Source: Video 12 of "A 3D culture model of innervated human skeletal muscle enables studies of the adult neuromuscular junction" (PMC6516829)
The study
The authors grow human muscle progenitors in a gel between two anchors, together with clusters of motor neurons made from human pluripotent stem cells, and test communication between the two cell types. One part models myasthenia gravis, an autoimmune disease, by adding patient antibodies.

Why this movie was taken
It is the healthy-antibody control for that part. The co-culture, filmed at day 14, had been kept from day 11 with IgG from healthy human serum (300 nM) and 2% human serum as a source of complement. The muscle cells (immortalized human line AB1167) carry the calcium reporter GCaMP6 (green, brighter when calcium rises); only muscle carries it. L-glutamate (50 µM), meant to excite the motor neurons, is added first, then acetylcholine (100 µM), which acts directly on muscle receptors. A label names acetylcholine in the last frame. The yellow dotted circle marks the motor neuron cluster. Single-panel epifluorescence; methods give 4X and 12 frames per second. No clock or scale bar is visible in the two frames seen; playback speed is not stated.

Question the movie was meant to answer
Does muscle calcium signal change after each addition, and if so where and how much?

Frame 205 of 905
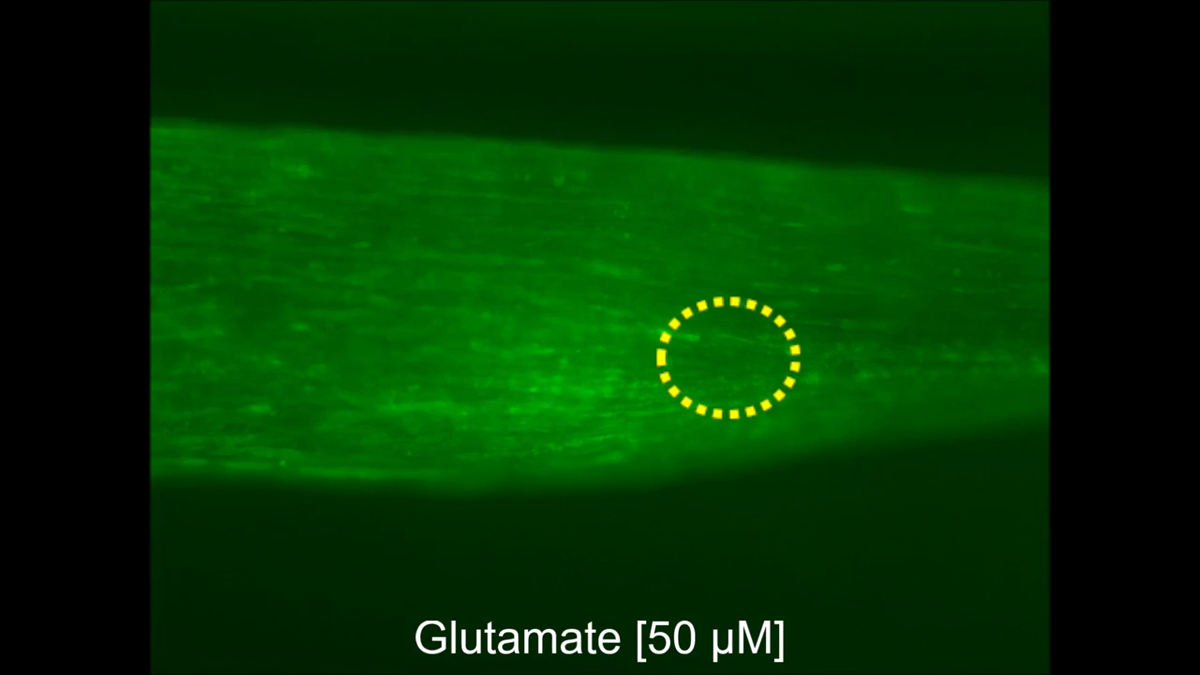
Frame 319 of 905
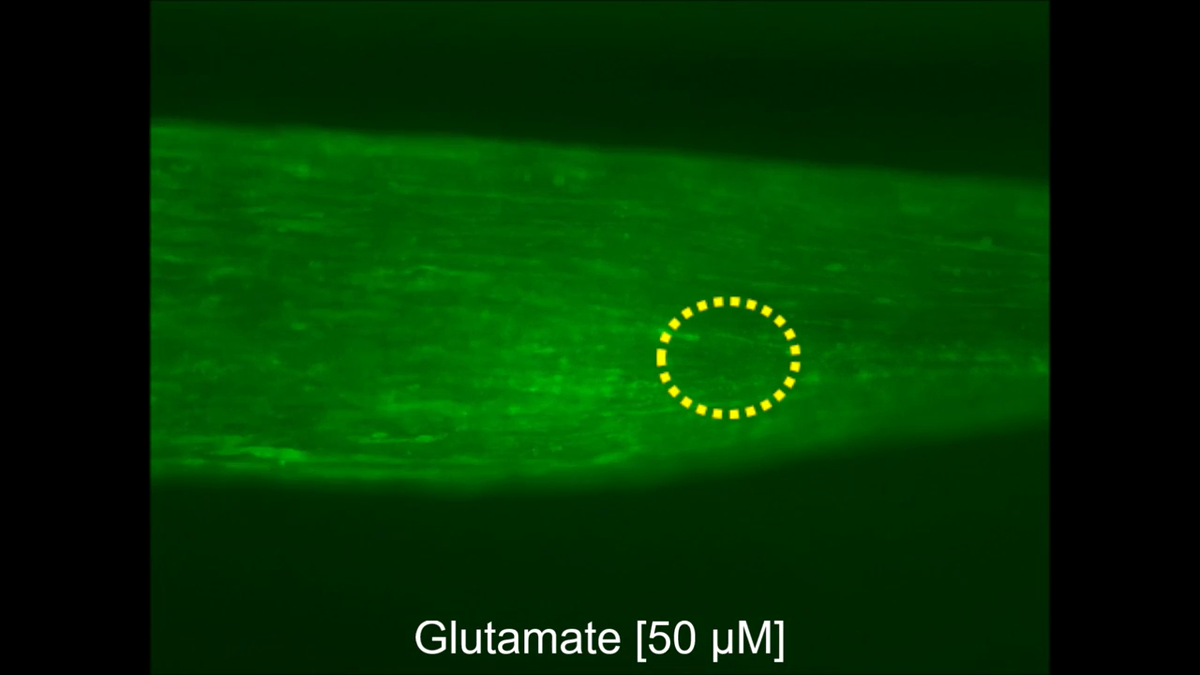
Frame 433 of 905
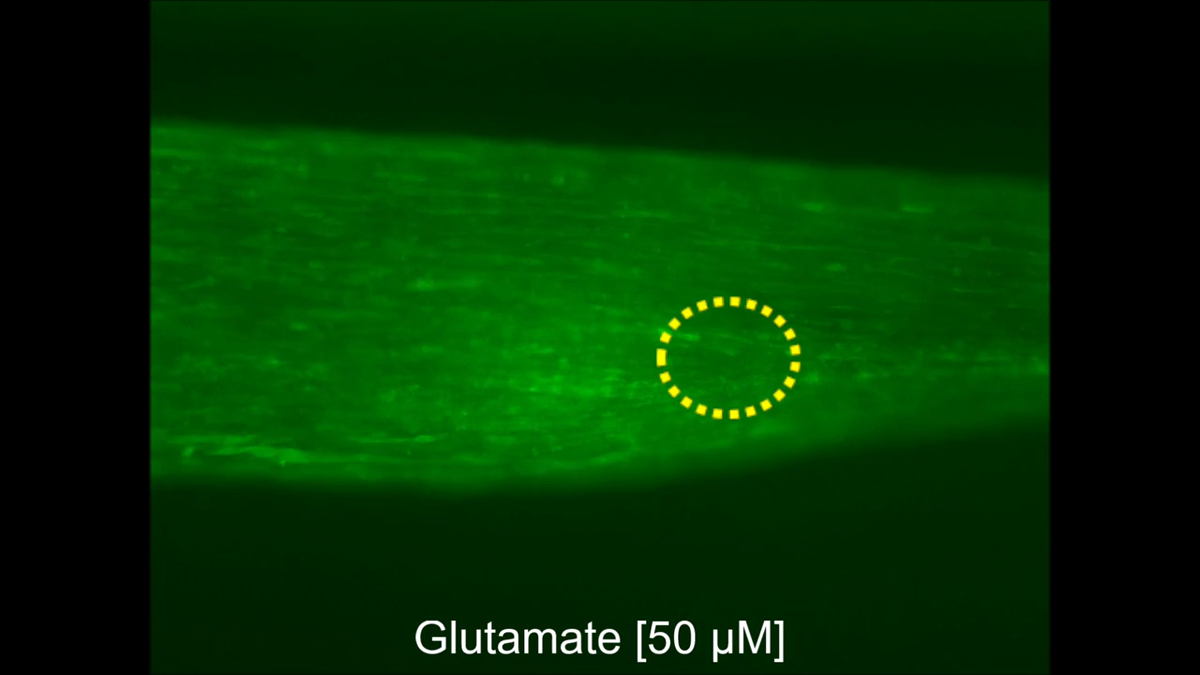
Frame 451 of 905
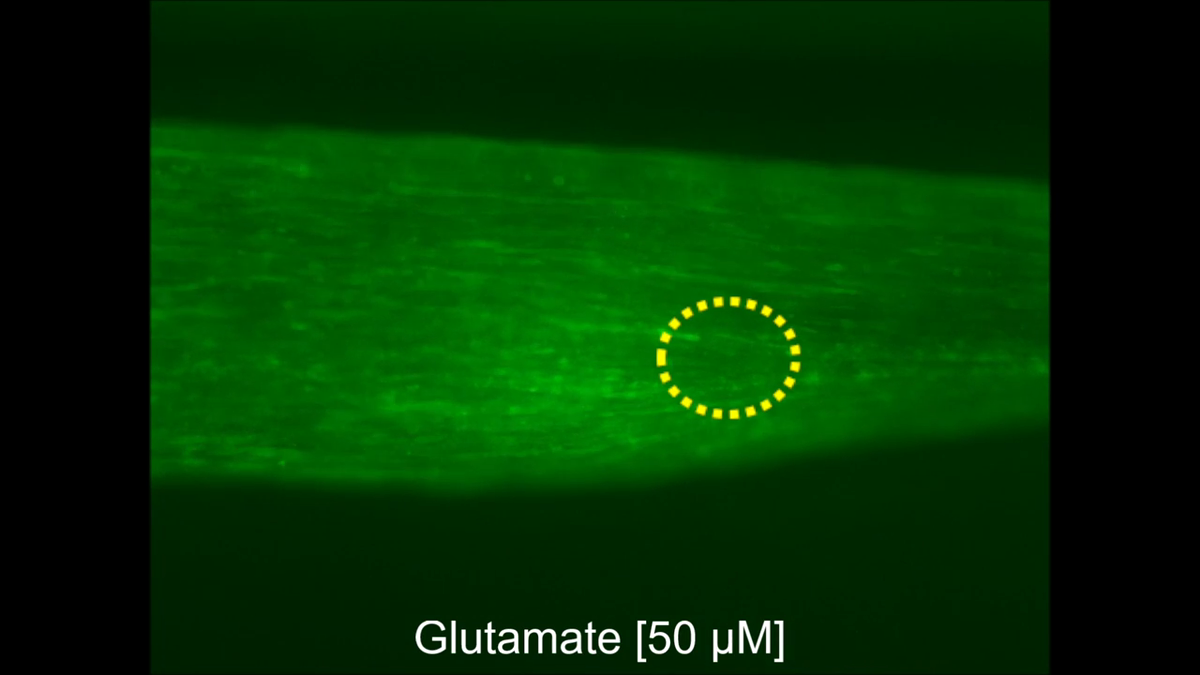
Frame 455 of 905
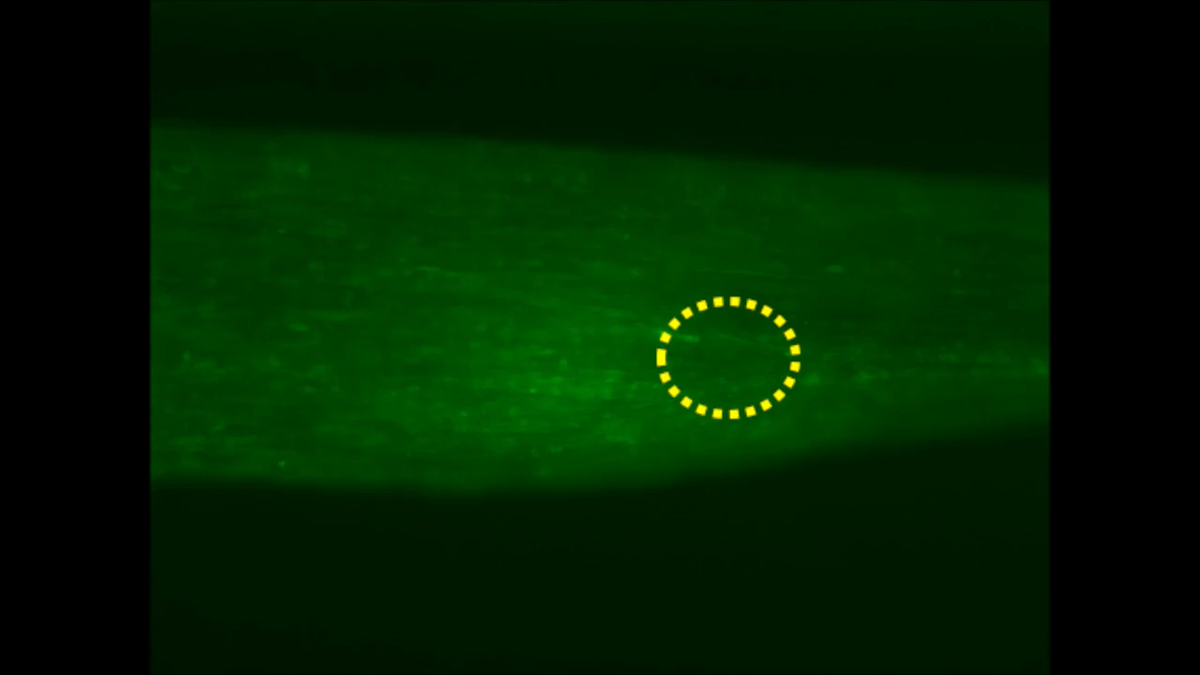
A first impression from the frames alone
Two distant fibre sets keep a nearly constant lag and slow down together, then come apart. The flare times in the notes suggest these sets are not simply independent, as the summary said. Upper edge: about 147, 177, 211, 251, 291, 327, 363, 405, 443. Band: about 167, 197, 233, 273, 311, 353, 399, 443. The band follows the upper edge by about 20, 20, 22, 22 and 20 frames for five cycles, while both intervals lengthen from about 30 to about 40. The lag then grows to about 26 and 36, until the two flares coincide at 443. Two unrelated oscillators would be unlikely to change interval in parallel by chance, although both could adapt alike to the same glutamate exposure. Inference: a shared or weakly coupled drive, such as connected motor neurons in the cluster alternating and then losing coupling. The sets lie too far apart for an obvious wave between muscle cells. With few cycles and approximate times, chance remains possible.

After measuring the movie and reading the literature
Muscle fibre rhythms drift, no link shown
Two groups of cultured human muscle fibres flash with calcium at a similar delay for a few cycles, but so do 7 of 192 fibre pairs in the same movie, about the 8 expected if every group keeps its own clock.

During glutamate exposure many fibres in this human nerve-muscle culture flash with calcium, repeatedly and often regularly. The first reader saw that upper-edge fibres and a band below the neuron cluster kept a near-constant delay for five cycles while both slowed, and suggested linked neurons.

What could not be tested comes first. Neurons carry no reporter, no blocker was used here, and I did not measure how weak a coupling my statistics could detect. The cause of each rhythm is therefore unknown.

The timings are right. From one source image per three file frames I segmented fibres by shared activity and measured half-rise times. The band follows by 22, 23, 21, 21, 24, 28, 36 and 41 frames, until the flares coincide. Halves of the band agree within one frame in 8 of 8 flares.

The inference is not supported. The upper edge steps from 31 to 37 frames and then changes little, while the band lengthens to about 45; their phase drifts, turns and slips. In 192 well separated pairs from 24 rhythmic units, 7 hold so steady a lag; independence predicts 8.1 (3-13). Mean phase locking is 0.251 against 0.247 expected. For this pair, independent simulations with each unit's own trend reach its phase locking in 76% of runs and its steady lag in 10-12%. Video 6 (3 of 44 pairs, 2.9 expected) and Video 9 after Waglerin (2 of 73, 2.4 expected) agree.

Some measurements lean the other way. The pair ranks 16 of 181 in phase locking, raw intervals correlate at 0.77, and shuffled intervals give P = 0.0016. All three reward two units that happen to have similar periods or trends; detrended correlation is 0.18. My null preserves trends, so it cannot exclude a shared slow drive. In this movie, though, 10 of 24 units lengthen their intervals and 14 shorten them. In Videos 6 and 9 all units shorten (13 of 13, 16 of 16), so a common trend is detectable when present.

Where the clocks sit is open. One muscle-alone movie showed no regular unit among 5, and the paper's blockers reduce responsive area, favouring separate motor neurons. One regular unit in saline before glutamate and rhythms persisting under Waglerin keep other sources possible.

The paper measures projected area, not timing, and says that most motor neurons do not release synchronously, though it calls Video 7 contractions synchronous. Related cultures report faster contraction with glutamate or independent and synchronised myotubes.

Verdict: real timings, adequately explained by chance alignment of separate rhythms. Coupling is unsupported, and brief weak coupling is not excluded.

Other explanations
1. Linked motor neurons alternate, then lose coupling (first reader). For: similar intervals for five cycles; raw correlation 0.77; rank 16 of 181. Against: 7 of 192 pairs versus 8.1 expected, mean locking at the independent value, phase drifting throughout. Neurons not imaged, power not measured. About 7%.
2. Shared slow adaptation to glutamate, without phase coupling. For: in other cultures nearly all units change together (16 of 16 shorten in Video 9 after WTX-1, 13 of 13 in Video 6). Against in Video 12: 10 of 24 lengthen and 14 of 24 shorten. About 3% as the cause of this pair's match.
3. Muscle-to-muscle wave. Against: the sets are about 236 px apart across the tissue and units between them run at other rates. Below 1%.
4. Artefact (flicker, splice, display scaling, motion). Against: fibres flare at different times, with sharp rise and slow decay, and no cut in the window. Below 1%.
Source of the separate clocks, unresolved: (a) motor neurons firing separately. For: BOTOX and d-tubocurarine reduce responsive area in Fig. 3D; no regular units in one muscle-alone movie (0 of 5). Against: one regular unit was seen in saline before glutamate in Video 6, and rhythms persist with WTX-1 in Video 9. (b) Fibre-intrinsic spiking. For: very regular single units (variation 1-2% in 3 of 5 regular units, Video 9 before WTX-1, only 4-6 flares each). Against: the same blocker data.

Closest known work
Nearest: PMC6516829 (source, opened in part). Same movie; it quantifies responsive area and states that most motor neurons do not release transmitter synchronously. Fibre-to-fibre timing is not measured.
PMC7599749 (opened at passages): human myotubes with rat spinal explants; L-glutamate raises contraction frequency by about 1.5-2.5 Hz over controls. Same: glutamate raises repetitive muscle activity. Differs: contractions described as synchronous; no lag between fibres.
PMC5095645 (opened at passages): rat myotubes without neurons; early near-synchronous bursts, and cites myotubes becoming electrically independent. Differs: no neurons, no glutamate.
PMC6190753 (opened at passages): spiking 'somewhat randomly' at first, later synchronised. Differs: opposite end state.
PMC4273590 (opened at passages): fibrillation of denervated fibres; relevant only to intrinsic clocks.
PMC7064368 (opened at passages): neuron cultures going from random firing to synchronous bursts.
Left as new: nothing for the claimed coupling. The only addition is a measured list of independent fibre rhythms in three movies of this paper.

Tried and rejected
Shuffled intervals, P = 0.0016: rejected as evidence of coupling because it removes slow trends.
Raw interval correlation 0.77 (0.57 without the first): falls to 0.18 detrended.
First count of locked pairs, 12 of 458 ordered pairs against 7.3 expected (2-12), at the upper limit: counted directions and duplicate masks of one fibre. After merging and using unordered pairs, 7 of 192 against 8.1.
Resetting of the band by upper-edge phase: none visible in 7 intervals, too few to test.
Limits: units needed at least 6 consecutive flares and modest variability, so irregular fibres are excluded (26 of 40 masks kept, 24 after merging). Four of the 7 locked pairs lie among upper-left units 14, 27, 35, 37, where light bleed is possible. Short segments (28-35 source frames) cannot prove absence of slow rhythms. The d-tubocurarine part of Video 7 was not analysed. No simulated-coupling power test was run.

